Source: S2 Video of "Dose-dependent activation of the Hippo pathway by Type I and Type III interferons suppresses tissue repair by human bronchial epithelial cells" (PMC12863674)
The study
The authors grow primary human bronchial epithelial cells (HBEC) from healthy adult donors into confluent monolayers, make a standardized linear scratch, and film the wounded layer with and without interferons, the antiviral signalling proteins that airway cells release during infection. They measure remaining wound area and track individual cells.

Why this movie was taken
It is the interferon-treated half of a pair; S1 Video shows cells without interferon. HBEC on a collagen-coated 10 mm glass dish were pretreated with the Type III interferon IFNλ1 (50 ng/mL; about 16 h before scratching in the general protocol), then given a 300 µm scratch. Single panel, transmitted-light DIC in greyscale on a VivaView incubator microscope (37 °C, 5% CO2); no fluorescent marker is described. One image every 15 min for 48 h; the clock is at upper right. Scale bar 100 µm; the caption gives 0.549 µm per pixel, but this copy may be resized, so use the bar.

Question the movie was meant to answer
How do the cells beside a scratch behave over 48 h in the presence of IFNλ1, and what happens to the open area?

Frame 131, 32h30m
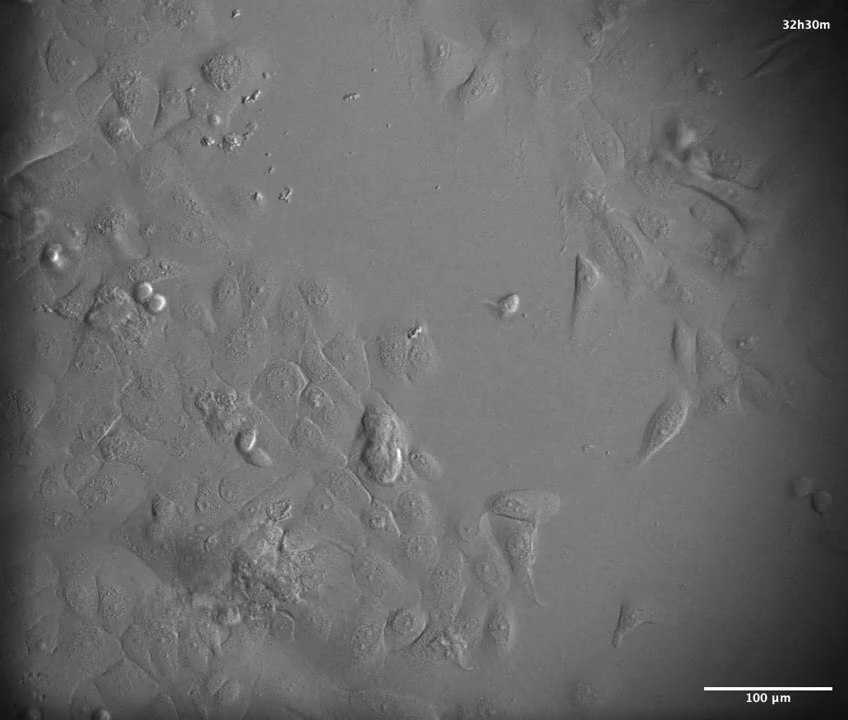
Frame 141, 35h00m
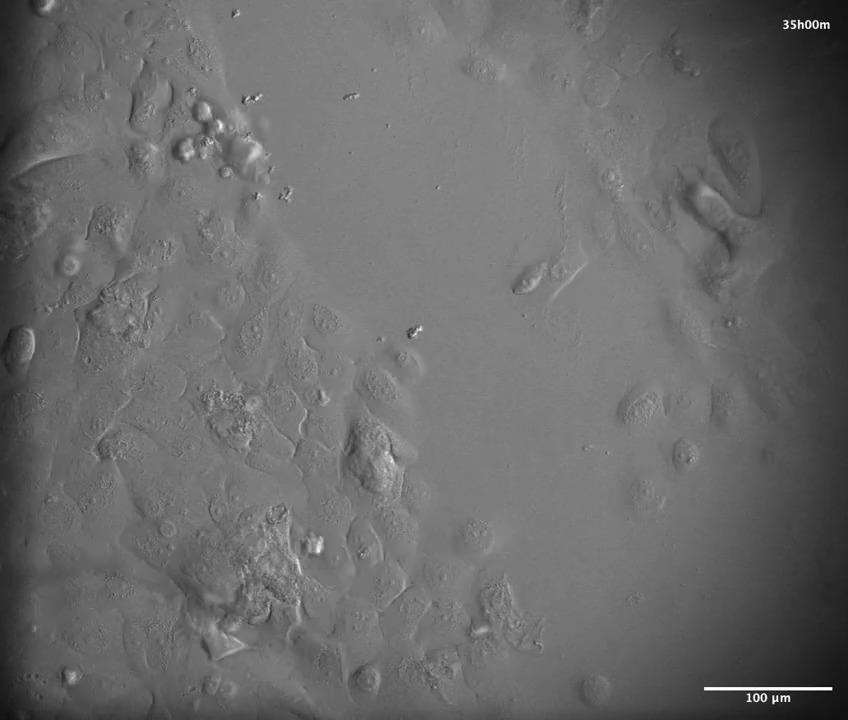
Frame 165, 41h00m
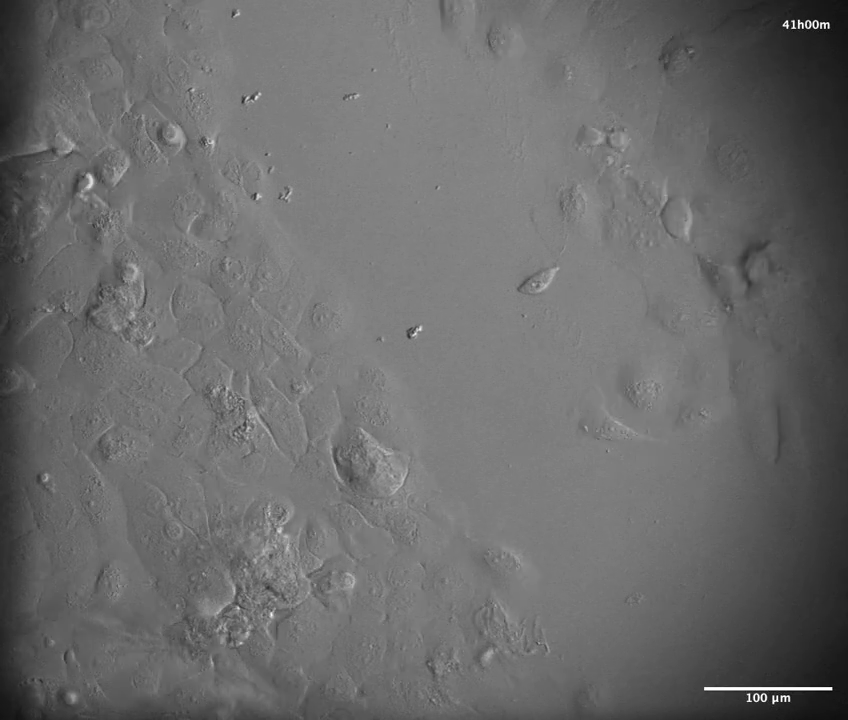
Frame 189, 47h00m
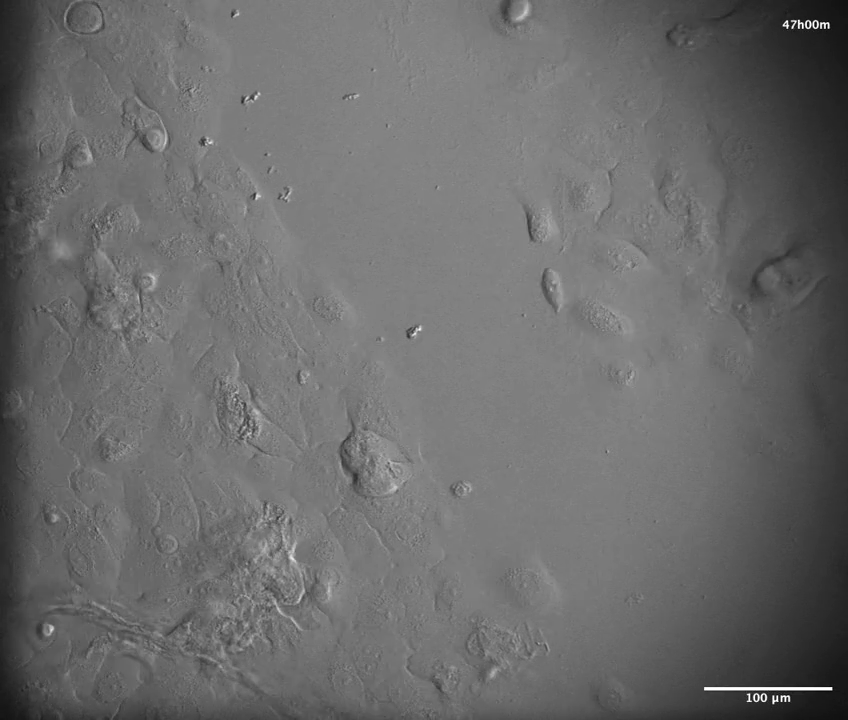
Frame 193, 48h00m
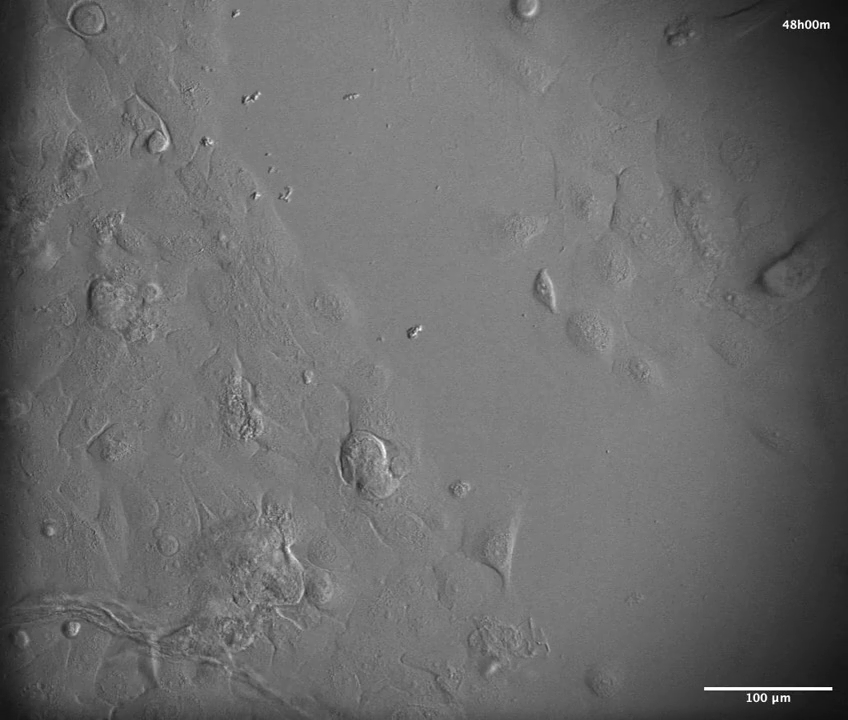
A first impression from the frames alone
A cohesive sheet stops at a free edge while bare space stays open and cells still divide. Seen: from about 35h to 48h the left edge settles into a nearly fixed diagonal. Cells behind it show sharper angular borders and divisions continue, yet about 140-150 µm stays bare at mid-height. Known: a free edge and added cells normally favour advance. Inference: the layer may have entered a jammed or maturing state in which free space no longer triggers leader formation. That differs from the earlier problem of poor cohesion, so there may be two successive limits: loose, undirected cells first, then a cohesive but arrested edge. Medium ageing, donor or local substrate damage could also stall it.

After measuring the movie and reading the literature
Interferon-treated cell sheet stops, leaving wound open
In this one treated wound most of the left cell sheet stands nearly still for the last 13 hours with about 140 µm still bare, but untreated cells also quiet down over the same hours, and the paper's own plots show untreated wounds stalling unclosed.

What could not be tested comes first: no untreated wound was filmed open at 35-48 h, and washout, fresh medium or staining cannot be run here. The cause of the stall is therefore inferred, from one dish per arm.

The sighting largely holds. After three blocks pinned by debris are dropped, the edge moves at 0.51 µm/h from 35 to 48 h (CI -1.07 to 0.80). Five of seven blocks are within 1.1 µm/h of zero, while in the lower part one advances at 3.7 and one retreats at 4.1. The mid-height gap stays at 131-153 µm. Stage drift is at most half a pixel, and the same method sees a real advance of 6.2 µm/h at 23-30 h. Polygonal cells reach the edge. At least two of about three rounded cells in one crop split at about 36-40 h, but bright rounded spots fall from 6.2 to 0.9 per frame by the end, so continued division holds only for the first hours.

Two phases do exist: at 12-23 h the edge creeps at 1.7 µm/h with cells behind it moving at 28 to 15 µm/h, and later both are nearly still. That is compatible with the reader's two limits, but does not show jamming: neighbour exchange and junctions are unmeasured.

The late quiet is not special to interferon. Untreated cells in S1 slow from 27.9 to 3.2 µm/h against 27.7 to 2.2 in the treated sheet, which leads by several hours. S1 is closed by about 14-16 h, so crowding may explain it. S9 Fig is more telling: untreated wounds in three wells level off about 35% open from 12 to 36 h, and ruxolitinib-treated wounds do much the same. That comes close to the reader's refuting condition. Against it, Fig 1A mock wounds close by 24 h, and an area-macro floor is possible.

Fixed speckle on the dish is dense left of the edge and sparse in the lane left bare, a warning that the two gaps differ. But the edge lies 23-61 µm beyond the speckle border in every window, line-wise correlation is mostly negative and single cells enter the lane, so this stays a lead.

My reading, at 0.45: IFNλ1 delays closure while cells are motile, and a general quieting freezes what remains. The plateau is already plotted by the authors, and slowing of free epithelial edges is known (PMC4831833). What is left is an earlier quieting under IFNλ1, untested in replicates.

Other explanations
(1) Substrate left by the scratch, 0.2 as main cause. FOR: before cells arrive, lower-half static speckle is about 122-131 per 10^4 µm² at -90 to -30 µm, 21 at the next bin and 0-6 in the lane later left bare, against 41-98 in the untreated gap, which is fully colonised. AGAINST: the edge sits 23-61 µm beyond the fitted border in all 7 time windows, not on it, and kept creeping at 12-23 h; line-wise correlation of border and edge is negative in 5 of 6 windows (rho -0.62 to -0.14, once 0.21); one right-hand band carries speckle yet fills little; single cells cross or sit in the lane; speckle is not a collagen readout. (2) Sustained IFNλ1-LATS-YAP suppression at the edge, 0.2. FOR: YAP is cytoplasmic 4 h after wounding and rescued by LATS1/2 knockdown; treated plateau is higher and treated cells quieten sooner. AGAINST: no YAP data after 4 h; untreated and ruxolitinib plateaus. (3) Jammed cohesive sheet as a second, separate limit, 0.12. FOR: the edge was creeping (1.7 µm/h) with fast cells behind it at 12-23 h and near-halted with still cells behind it at 35-48 h, so the two phases do differ; polygonal outlines. AGAINST: no shape index, neighbour exchange or junction data; a closed untreated sheet reaches the same speed. (4) Drift, focus or segmentation artefact, 0.03: drift <=0.5 px, real advance detected at 23-30 h; but debris pinning did bias my first estimate.

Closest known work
Nearest: PMC12863674 (source, opened): same cells and assay, stall present as area plateaus in S9 and Fig 1A; left over are the edge speed by position, the cell speeds of both movies, and 36-48 h. PMC4831833 (opened): free edges of MCF7 and MDCK sheets on collagen speed up, plateau, then slow; same kind of slowing, other cells, no interferon, no full stop in the passages read. PMC8064576 (passages): scratched endothelium closes fast, then slowly from about 6 h. PMC7026004 (passages): mature bronchial epithelium is quiescent and jammed; air-liquid interface, no free edge. PMC12731330 (passages): scratching may damage or remove matrix. PMC3341393 (abstract only): deposited laminin-332 matrix suppresses keratinocyte migration. PMC4687586 (active jamming in a monolayer): not available, a lead only.

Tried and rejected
My first edge speeds (0.00 at 35-48 h, 1.19 at 12-23 h) included three debris-pinned blocks; excluding them overturned my claim that the edge was already arrested at 12-23 h, since it was creeping forward at 1.7 µm/h with a CI above zero. Texture-only edges before about 10 h followed substrate speckle. The line-wise speckle-edge match failed. The 15-min speed map was pixel-quantised and was redone. Bright-spot counts cannot separate mitosis from death.

